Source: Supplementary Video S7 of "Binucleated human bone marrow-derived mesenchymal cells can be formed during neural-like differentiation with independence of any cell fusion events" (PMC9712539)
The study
The authors culture mesenchymal stromal cells from the bone marrow of healthy human donors, put them in a neural induction medium (retinoic acid, dibutyryl cAMP, BDNF, GDNF, IGF-1), and follow live cells and their nuclei by time-lapse microscopy.

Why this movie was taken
It is part of the description of cell nuclei during neural induction. Cells were transfected with histone H2B-GFP one day before neural differentiation; green marks chromatin, so the nuclei of expressing cells. Cells without green may simply not express the construct. Grey is phase contrast, showing cell outlines; the frames seen show the two overlaid in one square panel on a black border. Widefield imaging at 37 °C in gridded dishes; the straight lines across the field may be the grid (not stated). Images were taken every 30 min within the first 71 h after induction medium was added; the exact span of this movie is not given. No clock or scale bar is visible in the frames seen.

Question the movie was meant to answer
What happens over time to the shape and position of the nuclei, and to the outlines of the cells, in induction medium?

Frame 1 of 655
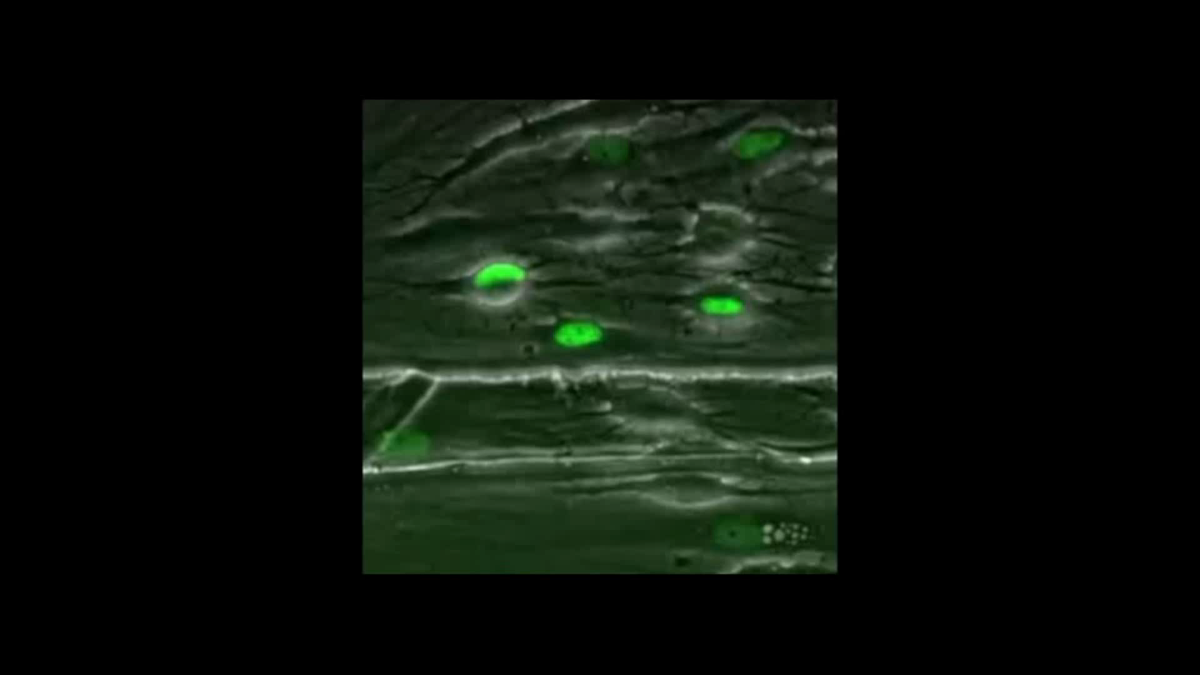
Mesenchymal stromal cells from human marrow are being watched as induction medium pushes them toward a neuron-like form. On a dish they normally lie flat and spindle-shaped: actin stress fibres anchored at focal adhesions keep the cell spread, and tension from this cytoskeleton, passed through the LINC complex and resisted by lamins and chromatin, flattens the nucleus. Retinoic acid and dibutyryl cAMP, which activates PKA, act on gene expression, and in other cells raised cAMP also relaxes actomyosin. The movie therefore tests whether nuclei change shape and position as cell outlines change.

Most cells here still look stromal: crowded, broad and thin, aligned roughly along one axis, with little phase halo. Seven nuclei carry H2B-GFP, at levels that probably reflect uneven uptake of the construct. Most are smooth ovals; the central one has dark gaps, probably nucleoli, which fits interphase. One cell already departs from this pattern: its strong halo shows that its body is thick and rounded, and its chromatin forms a crescent along one side, as if pushed aside or indented. It could be responding early, or be stressed; one frame cannot tell. An unlabelled neighbour also looks raised. The vesicles beside one dim nucleus are probably lipid droplets.

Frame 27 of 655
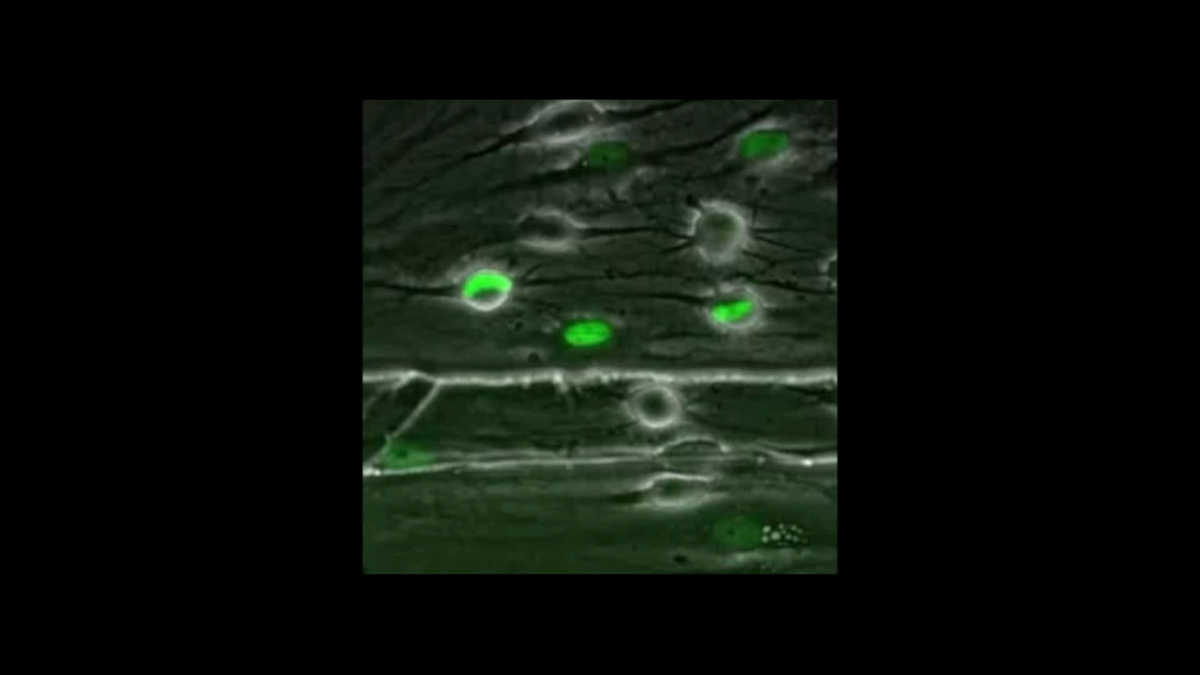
The stromal cells are now drawing their spread cytoplasm in around the nucleus, so the crescent cell was an early example rather than an outlier. The unlabelled cell between the grid lines goes from nearly flat to a compact, haloed sphere, and the raised unlabelled cell rounds up too. Thin extensions still radiate from several bodies, suggesting that the sheet retracts while some adhesions hold. Loss of actomyosin tension and adhesion, perhaps through cAMP–PKA, is a plausible cause: in vascular smooth muscle, though not endothelium, raised cAMP strips stress fibres and condenses the cells within minutes [PMC5473867]. Stress retraction would look similar.

Nuclei respond unevenly. The labelled cell to the right of centre rounds, and its nucleus tilts and becomes notched, probably because less flattening tension leaves it free to turn and deform. Its bar shape recalls a metaphase plate, but the nucleus was already compact before rounding, so mitosis is unlikely. The crescent persists as its cell shrinks. The central nucleus, in a still-flat cell, stays a smooth oval, linking nuclear deformation to cell rounding. Each image is held for about eight frames, so this took three image steps, about 1.5 h at 30 min each.

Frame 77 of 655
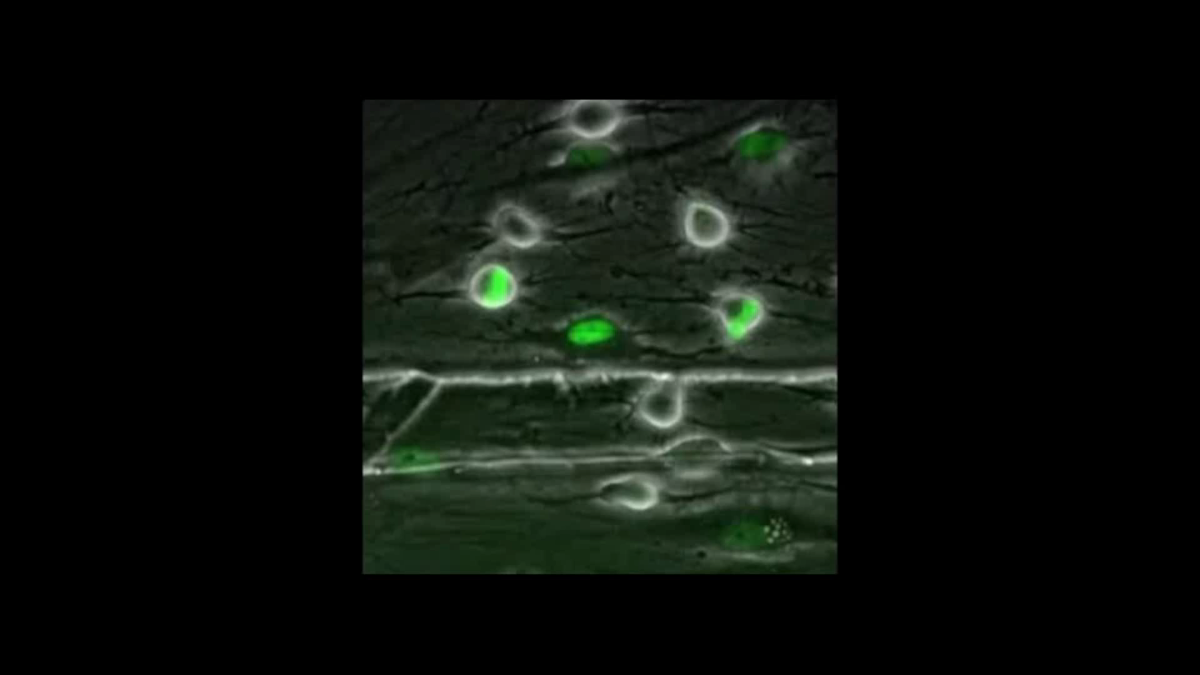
The cells keep condensing onto compact bodies, and in the rounded ones the nucleus is now mobile. In the crescent cell, the chromatin passes from a cap on one side, through a bar across the middle, to an upright position against another side, a turn of about 65° over six image steps (roughly 3 h). The notched nucleus also steepens and then bends into two joined lobes along the cell edge. Neither chromatin mass splits, which further weakens mitosis. Loosened nuclear anchorage, with microtubule motors or residual actomyosin pushing, probably drives this; rolling of the whole cell could contribute.

The haloed cell near the top right loses its ragged margin and becomes a smooth teardrop, while the topmost cell rounds up. An unlabelled cell below the grid rounds and then pushes out a lobe to one side, becoming pear-shaped. Fine processes persist, probably partly retraction fibres still attached to the dish rather than new neurites. The central nucleus remains oval in its flatter cell, and the vesicles beside the dim nucleus gather into a tight cluster, suggesting that cytoplasm is drawing inward there too.

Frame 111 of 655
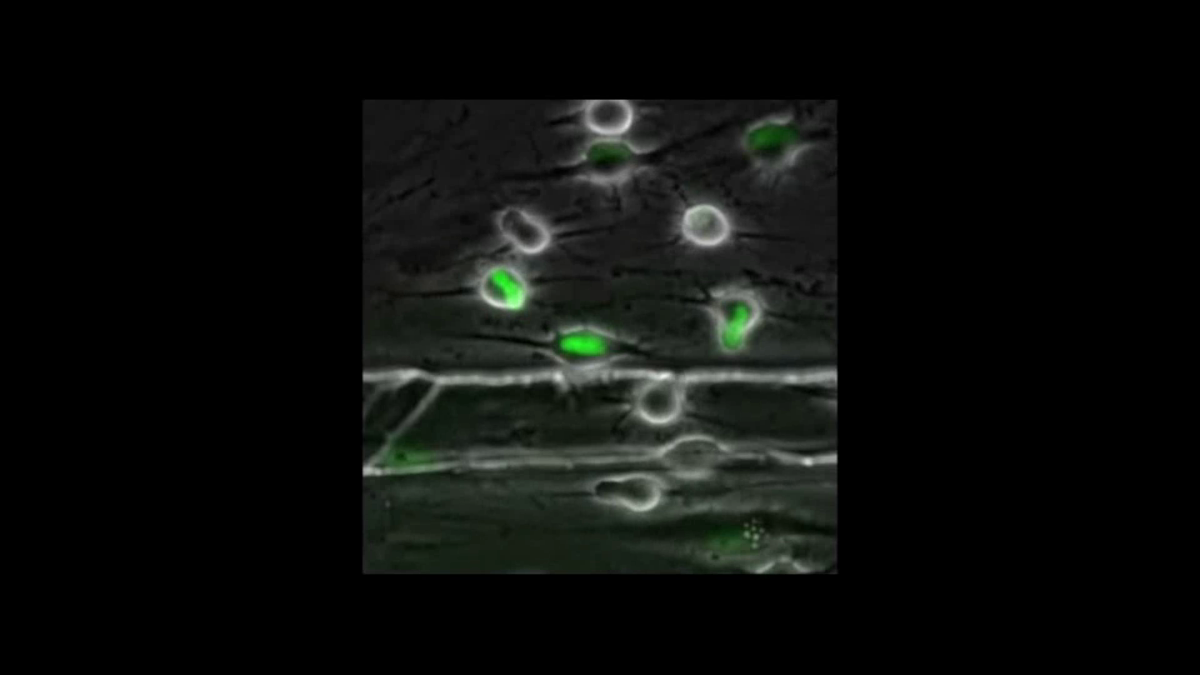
The retraction now reaches the central cell, the flattest of the brightly labelled ones. Its broad margin draws in gradually to a haloed, lens-shaped body with a tapering process at each end. Its nucleus tips by only some 15° to lie level with that axis and stays a smooth, unnotched oval, so early retraction alone does not deform it. The two end anchors probably keep it under axial tension. The labelled cell beneath the topmost one gathers its lower margin too, and the teardrop cell rounds up.

In the former crescent cell the chromatin keeps turning in the same sense, from upright to diagonal, by about 55° over four image steps (roughly 2 h). The body stays in place with its side processes, which favours nuclear rotation over whole-cell rolling. The notched nucleus lengthens into a waisted, bent rod whose lower lobe fills a bulge of the cell, probably pushed there by cortical contraction or microtubule motors. It remains one mass, with no sign of division.

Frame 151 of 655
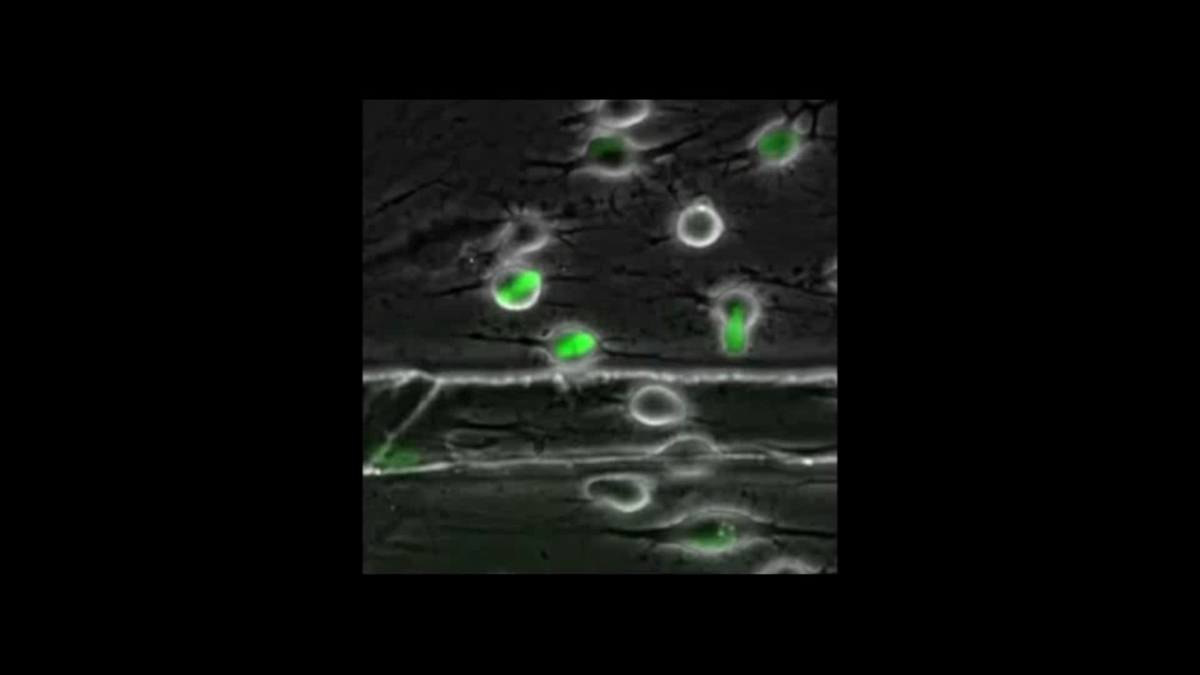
The central cell now shows that nuclear deformation follows rounding. Its lens-shaped body shortens into a compact soma between two long processes, and its once-smooth nucleus shortens, tilts off the cell axis and gains a thin transverse crease. Loss of axial tension probably lets the envelope fold; the chromatin stays one mass.

In the former crescent cell, the chromatin bar turns roughly another quarter, through horizontal to the opposite diagonal, over five image steps (about 2.5 h). It continues in the same sense as before, while a side process stays in place. Such persistence suggests a directed drive, perhaps dynein on microtubules, rather than random drift. The neighbouring notched nucleus instead straightens into a rod reaching into its cell's bulge, so confinement probably shapes it.

The flat labelled cell with the vesicles contracts into a spindle, carrying them over its nucleus; only the weakly labelled cell between the grid lines is still fully spread. Rounding is not one-way: the unlabelled cell above the rotating nucleus loses its halo and spreads a ragged margin, which points to living, remodelling cytoplasm rather than simple collapse.

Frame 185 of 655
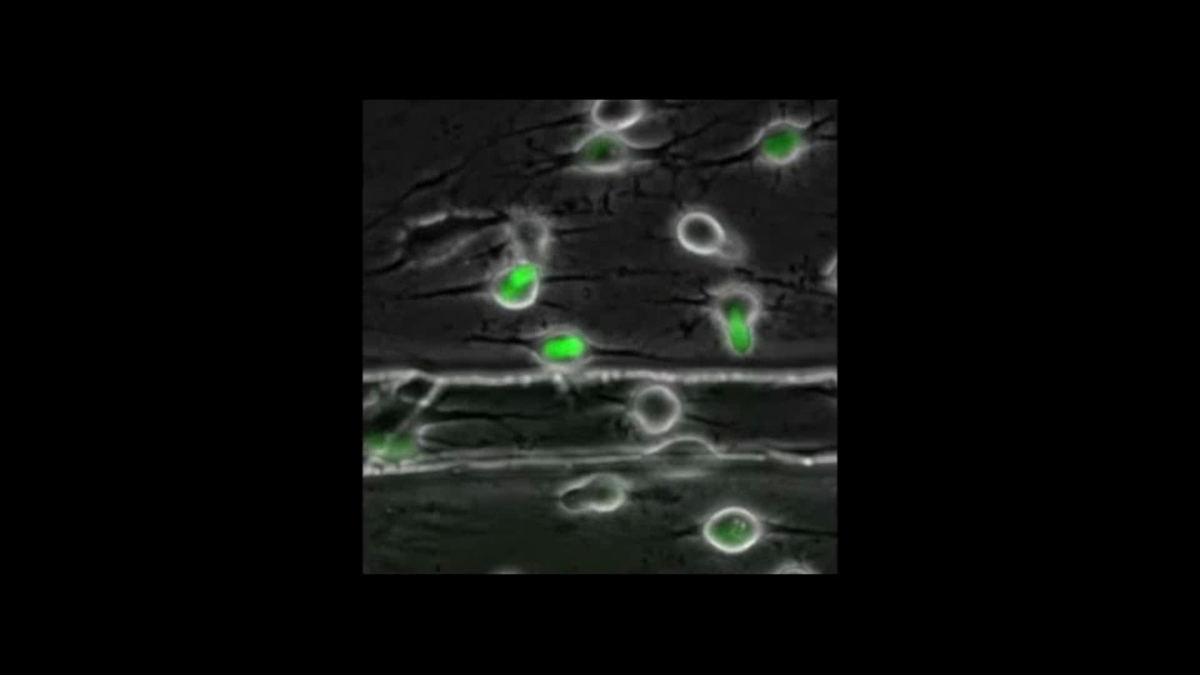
The labelled cell with vesicles now completes its retraction. It shortens gradually as a spindle, then snaps into a haloed sphere within about one image step (30 min), still tethered by side processes. That suggests progressive loss of adhesion until cortical tension wins. Its vesicles stay clustered over the nucleus. The weakly labelled cell between the grid lines is now the only labelled one still flat.

The central nucleus shows that deformation is reversible. It broadens as its crease fades, then narrows and swings back level with the two processes, so the crease was probably a transient fold rather than lasting damage. The formerly rotating nucleus merely steepens slightly and pushes toward its neighbour. This weakens my earlier case for a persistent directed drive; turning seems intermittent.

Rounded cells remain active: the former teardrop cell loses its upper bump and extends a short lobe on the opposite side, while the pear-shaped one below the grid pushes out a narrow lobe and shifts that way. Neither looks like a neurite. Each resembles the bulge that the notched nucleus fills in its own cell, so a displaced nucleus could sit inside; a bleb pushed out by the contractile cortex is the alternative.

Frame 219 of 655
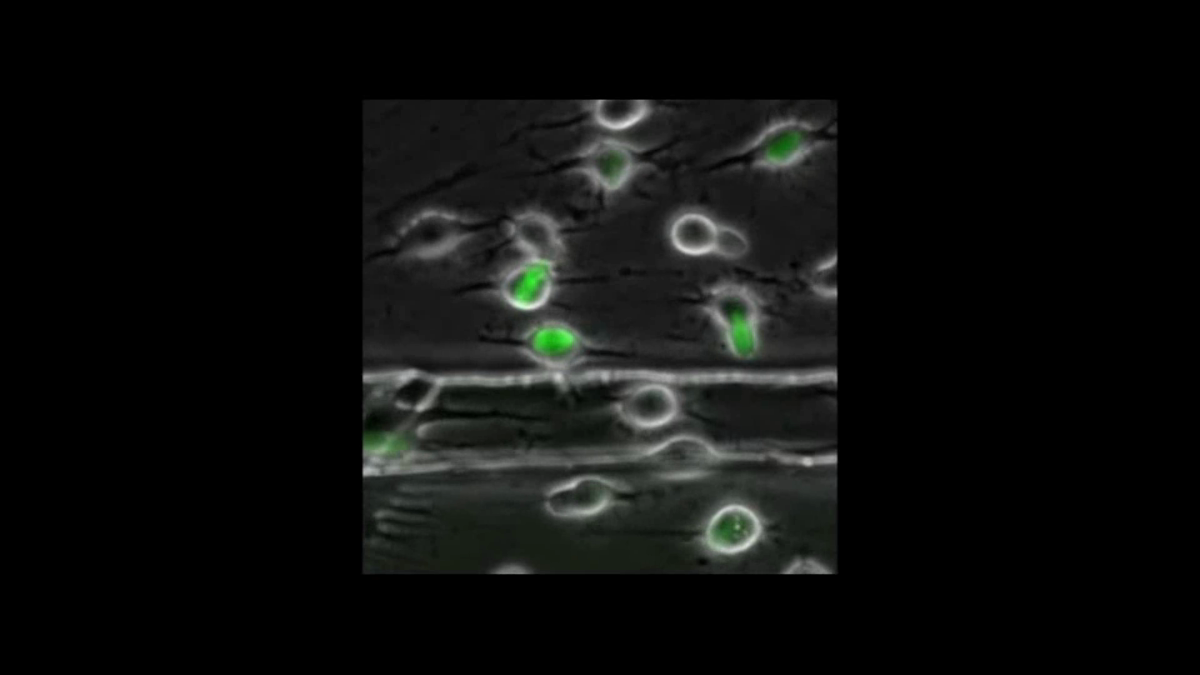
Rounded cells are now actively remodelling their edges rather than settling into one shape. Over four image steps (about 2 h) the pear-shaped cell below the grid withdraws its narrow lobe, pushes it out again, then broadens it. The former teardrop cell's lobe becomes a clear, thin-looking pouch behind a neck. Their persistence or regrowth argues against neurites so far. They could be pressure-driven blebs or bulges raised by a displaced nucleus: in similar induced cultures, moving nuclei push out such protrusions [PMC10848534]. The teardrop cell's signal is too faint here to show where its nucleus lies.

Retraction also continues: the spread unlabelled cell at the left draws in to a spindle. The labelled cell beneath the topmost one shifts away from it and gathers into a diamond, taking its nucleus along, while processes remain.

The central nucleus rounds into a smooth, plump oval as its cell slides along its processes, so the earlier crease has left no visible damage. The formerly rotating nucleus steepens and tips back, supporting intermittent turning.

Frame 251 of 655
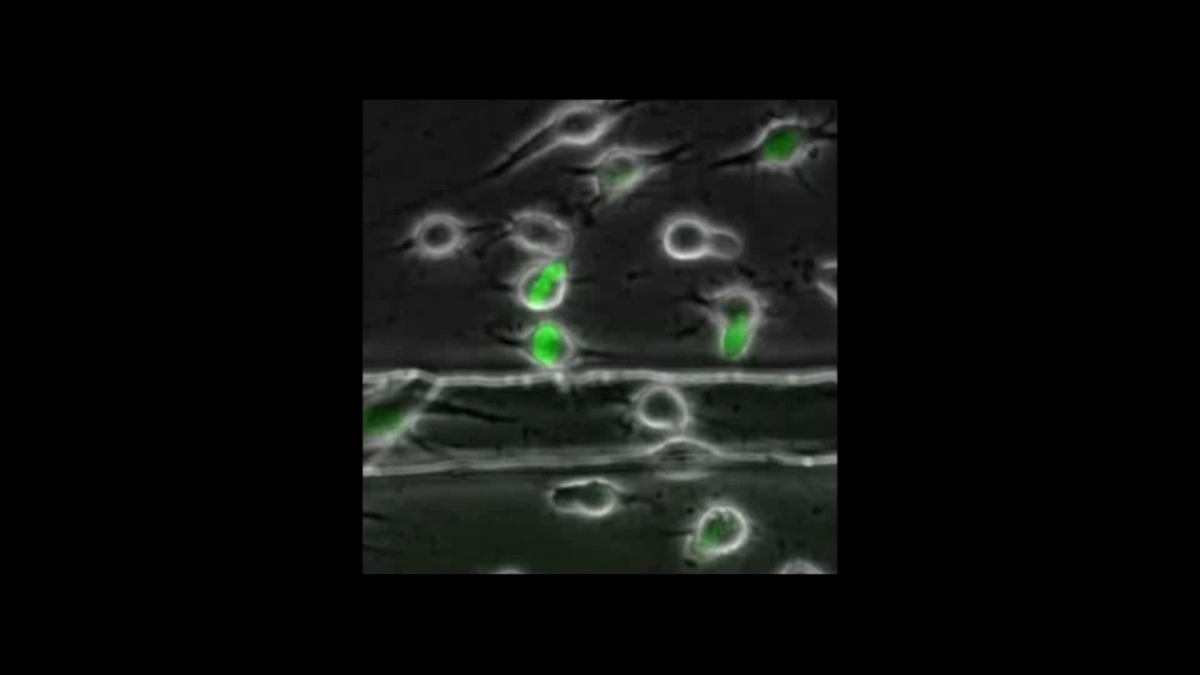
Nuclei keep turning and reshaping inside cells that stay anchored, while one rounded cell begins to lengthen again. The central nucleus swings from lying along the axis of its two processes to standing across it, most of the turn coming in two image steps (about 1 h). The processes hold their line, so the nucleus turned rather than the cell, probably driven by microtubule motors or cortical flow. The formerly rotating nucleus instead gains a waist as one end pushes into the bulge facing its neighbour, probably squeezed by the contracting cortex.

The topmost cell reverses its rounding: a long process thickens, then the body stretches into it as a spindle. This could be early neurite-like growth or simply respreading along an old adhesion track. Meanwhile the left unlabelled spindle rounds up, so cells are not synchronised.

The pear-shaped cell's lobe withdraws and returns, but the teardrop cell's persists; ordinary blebs usually last only minutes in other cells, so a simple bleb fits that stable pouch poorly.

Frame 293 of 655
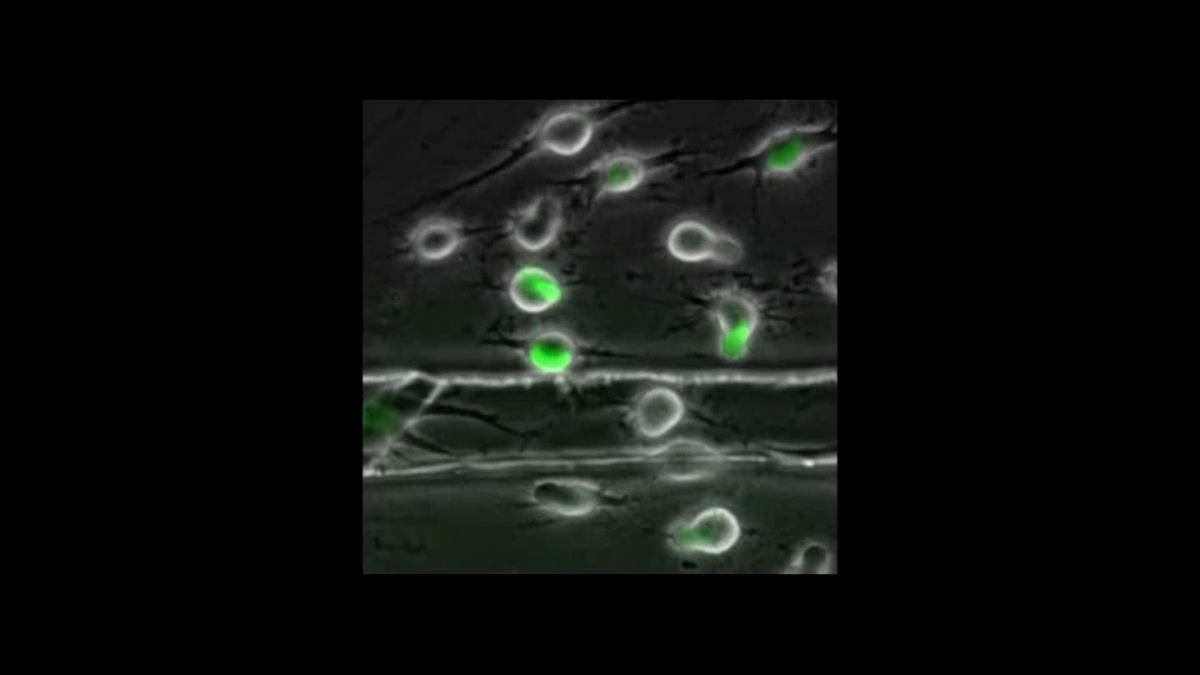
Two neighbouring nuclei turn by roughly a quarter in opposite senses over about five image steps (some 2.5 h), so each cell probably generates its own force. In the upper cell, the nucleus swings from facing its unlabelled neighbour to pointing away, and the bulge travels round with its tip. This corrects my view of a nucleus squeezed into a fixed bulge: its end probably pushes the margin out, although rolling of the cell is also possible.

The central nucleus tilts gradually back along its processes, which keep their line, then hollows on one side into a cup resembling the early crescent. Deformation therefore recurs even after a nucleus has recovered a smooth oval. The notched nucleus regains its waist between soma and bulge, and the vesicle cell extends a lobe that its nucleus enters.

The topmost cell's body rounds again but its long, thin process remains, giving a more neuron-like outline; whether this is growth or a retained adhesion track is still open.

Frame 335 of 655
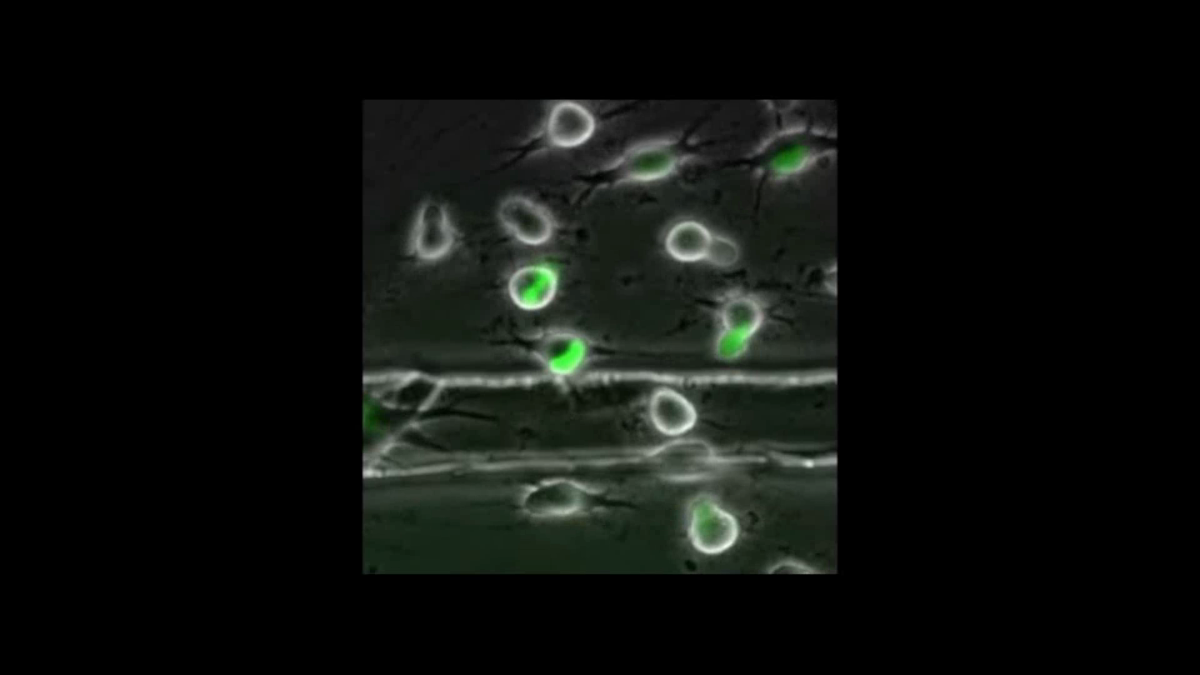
One labelled cell reverses its retraction, and its nucleus reshapes with it. The cell beneath the topmost one stays a compact sphere with a round nucleus, then lengthens into a spindle with branched processes over about two image steps (roughly 1 h). Its nucleus stretches into an oval along that axis, which supports renewed adhesion and axial tension elongating it. The topmost cell's long process largely withdraws meanwhile, so processes here are still provisional.

In the former crescent cell, the nucleus swings back through horizontal toward its unlabelled neighbour, reversing its last turn, and its protruding tip again travels round the margin. The vesicle cell's lobe and nucleus likewise shift together by about a quarter turn. Reversibility fits competing motor or cortical forces better than a fixed rotary drive, although partial rolling remains possible.

The central nucleus keeps its cup while turning gradually, so this deformation outlasts the earlier crease. The waisted nucleus now lies mostly in its cell's bulge, still as one mass.

